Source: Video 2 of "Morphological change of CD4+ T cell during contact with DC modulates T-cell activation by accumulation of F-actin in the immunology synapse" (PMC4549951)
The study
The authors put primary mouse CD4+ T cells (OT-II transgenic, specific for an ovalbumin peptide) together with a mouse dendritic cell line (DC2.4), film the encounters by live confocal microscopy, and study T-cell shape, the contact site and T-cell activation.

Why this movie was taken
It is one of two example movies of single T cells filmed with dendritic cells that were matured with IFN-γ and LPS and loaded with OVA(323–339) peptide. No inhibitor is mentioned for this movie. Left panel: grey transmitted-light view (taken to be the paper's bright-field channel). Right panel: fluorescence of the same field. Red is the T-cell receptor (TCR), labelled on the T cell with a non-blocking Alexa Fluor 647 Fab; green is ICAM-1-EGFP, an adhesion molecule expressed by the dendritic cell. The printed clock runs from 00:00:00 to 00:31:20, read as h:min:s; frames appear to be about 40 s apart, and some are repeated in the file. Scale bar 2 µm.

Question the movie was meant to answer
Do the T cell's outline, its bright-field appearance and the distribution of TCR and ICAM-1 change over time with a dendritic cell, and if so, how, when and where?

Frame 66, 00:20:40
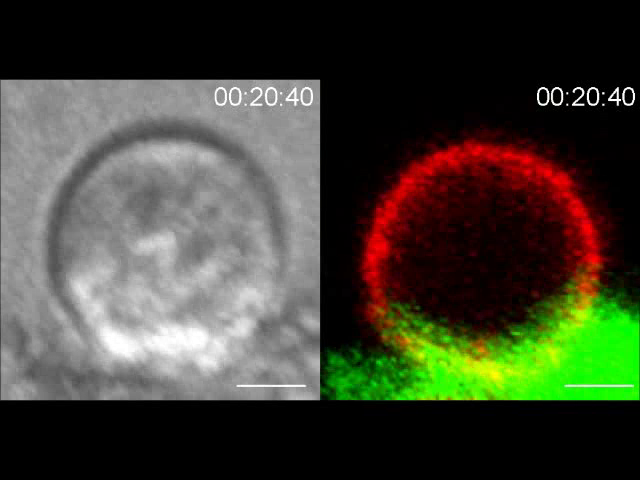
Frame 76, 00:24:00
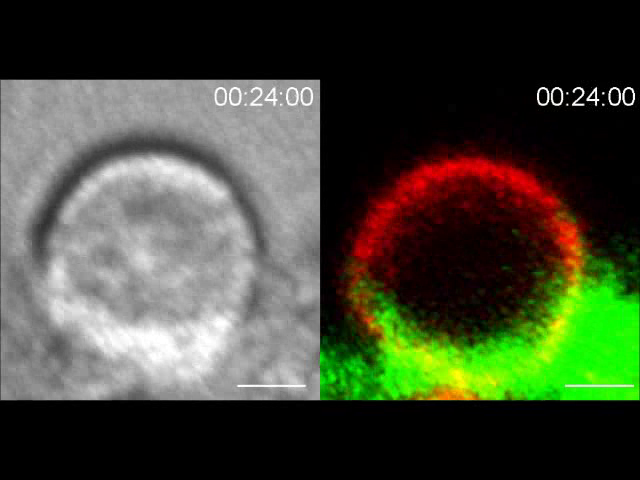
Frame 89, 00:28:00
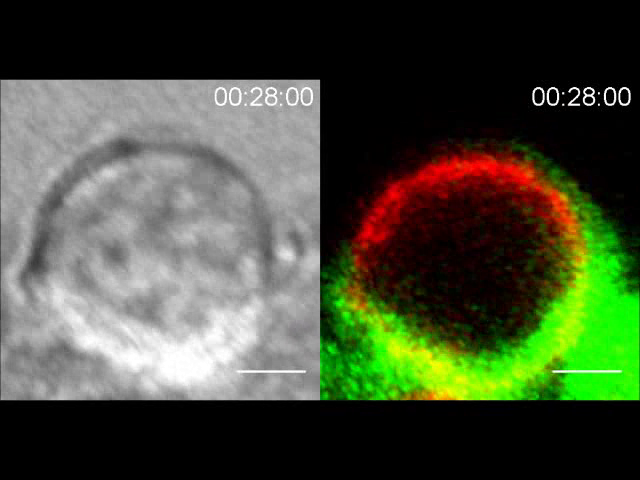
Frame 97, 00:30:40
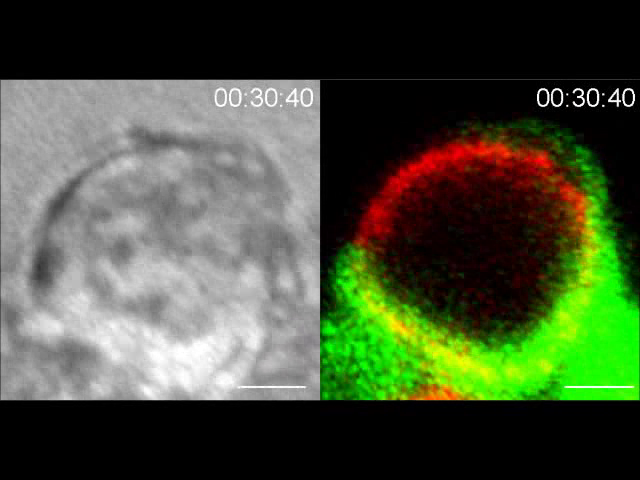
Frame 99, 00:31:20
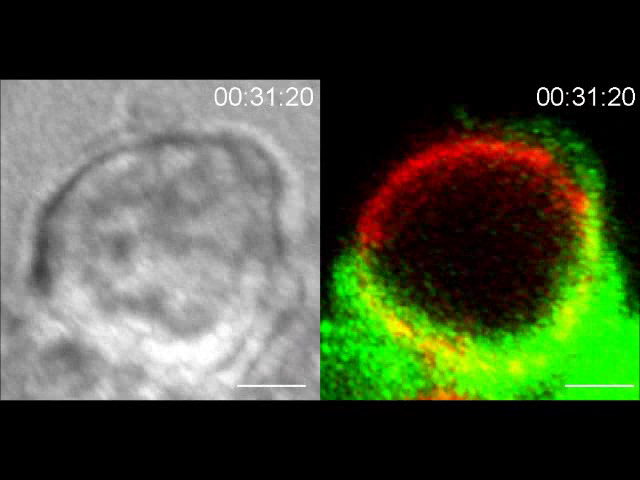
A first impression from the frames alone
The TCR stays strongest on the cap facing away from the dendritic cell while the contact grows. Seen: as ICAM-1 comes to cover much of the T-cell outline, the TCR remains a bright arc on the free cap and is dimmer or more diffuse along the cup. On the flank with the blunt ICAM-1 lip, the strong TCR arc begins where the lip ends at 00:30:00–00:31:20. Known: with cognate peptide the TCR is expected to gather at the contact. Inference: the TCR beneath the dendritic cell may be internalised, shed, displaced toward the free side, or spread optically by a tilted membrane; Fab access could also be limited. Alternatively, the T cell may not be strongly stimulated despite the extensive wrap. The abrupt boundary makes a real difference between covered and free membrane worth testing.

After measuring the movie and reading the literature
Receptor dims where a dendritic cell wraps
In one filmed T cell, the antigen receptor stays bright on the free side while the membrane on the two sides of the dendritic-cell cup dims to about half, with a brighter patch left between them; one optical slice without a membrane dye cannot show why.

First, what could not be tested: there is no z-stack of this cell, no neutral membrane dye and no calcium, so no cause can be shown. One test also went against my first reading: the red patch in the cup is not reliably brighter than free membrane late in the movie.

The reader saw TCR remain a bright arc on the free side while a DC wraps the T cell, dimmer along the cup, with an abrupt edge at the lip. I fitted the outline and measured the red channel around it.

The main contrast is real in this one cell. From frame 63, median TCR in the cup is below that of free membrane in 18 of 18 time points, and each shoulder of the cup is below every free sector in 16 of 18. Shoulders fall from about 170-180 to 104-112 while the cap is kept. Unevenness existed before contact but grew, with weakest/strongest going from 0.69 to 0.44. Spill, saturation and bleaching do not explain it.

The abrupt edge is not there. Red falls gradually under the right lip and on the left is low where ICAM-1 is faint; it shows no step at ICAM-1 arrival. Nor is the cup uniform: a patch lies at its bottom and that region brightens while the shoulders dim. It exceeds the 95th percentile of free membrane in 6 of 7 time points at early contact but only 2 of 18 late.

A loosely organised synapse is my leading account, at under half. Plane or attenuation changes are the main rival: the fitted radius shrank and the bright-field rim inverted, but the shoulders do not broaden and their integrated signal halves. TCR loss into the DC is possible; the red mass outside the outline is cut by the image edge and could be another labelled cell. Rotation and partial exclusion remain possible.

The lasting pattern does not repeat in Video 1, where covered membrane becomes 1.5-1.65 times brighter. The source says TCR accumulated at the interface, and its figures show contact foci; the retained cap is unmentioned. The nearest known result is the 'close contact' class without marked CD3 polarisation (PMC2726439). What is left as new is a single-cell time course. Interest is low to moderate.

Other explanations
1. Optical or plane change (about 25%; likely contributes): fitted radius goes 116 to 105 to 111 px; the bright-field rim inverts in the supplied frames (about 47-55); the cup is seen beside or through the DC. FOR also: red on the left falls before ICAM-1 is strong. AGAINST: shoulders do not broaden and lose integrated signal, and the cup bottom brightens. Uneven attenuation not excluded.
2. TCR internalised or transferred to the DC (about 15%): known process; red lies outside the outline under the cup. AGAINST: no rise inside the T cell (14-18); some orange signal is in the DC corner from the start, so it could be DC-held Fab or another labelled cell.
3. Rotation of a pre-existing dim side (about 7%): bottom-left is dim before contact, and the brightest cup spot shifts about 85 deg. AGAINST: late asymmetry exceeds the pre-contact range.
4. Active far-pole gathering, or exclusion from the whole cup (about 5%): cap shows no clear sustained gain over baseline. The weak late patch is compatible with partial exclusion.
5. Weak stimulation or poor Fab access (about 3%): not testable; calcium-imaging T cells were labelled before mixing, order for this movie unclear.

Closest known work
Nearest: PMC2726439 (opened, passages). T cell-immature DC contacts scored for CD3 and ICAM-1; 'close contacts' lack marked CD3 polarisation and clear CD3/ICAM-1 segregation. Same: close T-DC contact without net TCR polarisation. Differs: other TCR system, immature DCs, scored after 25 min. Left as new: only the time course in one cell of shoulders dimming while the free cap keeps its TCR.
PMC4549951 (source, opened): same cells and probes; reports contact accumulation, not the cap.
PMC6127336 (opened, passages): CD4 T cells lacking TSAd polarise TCR less to the APC; mutant, flow imaging.
PMC2211399 (opened, passages): ZAP-70 reporter at the 'antisynapse', citing CD3 there; here the cap keeps TCR rather than clearly gaining it.
PMC9963302 (opened, passages) and PMC7614748 (abstract only): TCR internalised or shed at synapses; possible routes for cup loss, untested here.

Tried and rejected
Rejected as causes: red saturation, green spill (would brighten the cup), bleaching (cap kept); broadening by a tilted membrane as sole cause. Rejected as descriptions: a step at ICAM-1 arrival and an abrupt lip edge. My own earlier claim that the patch stays as bright as the brightest few percent of free membrane failed its count (2 of 18 late; 1 of 18 by sector) and is withdrawn. Method sensitivity: the same profiles give covered/free above 1 at frames 26-40 (1.03-1.22), though by sector median only 2 of 4. A check failed (missing module).

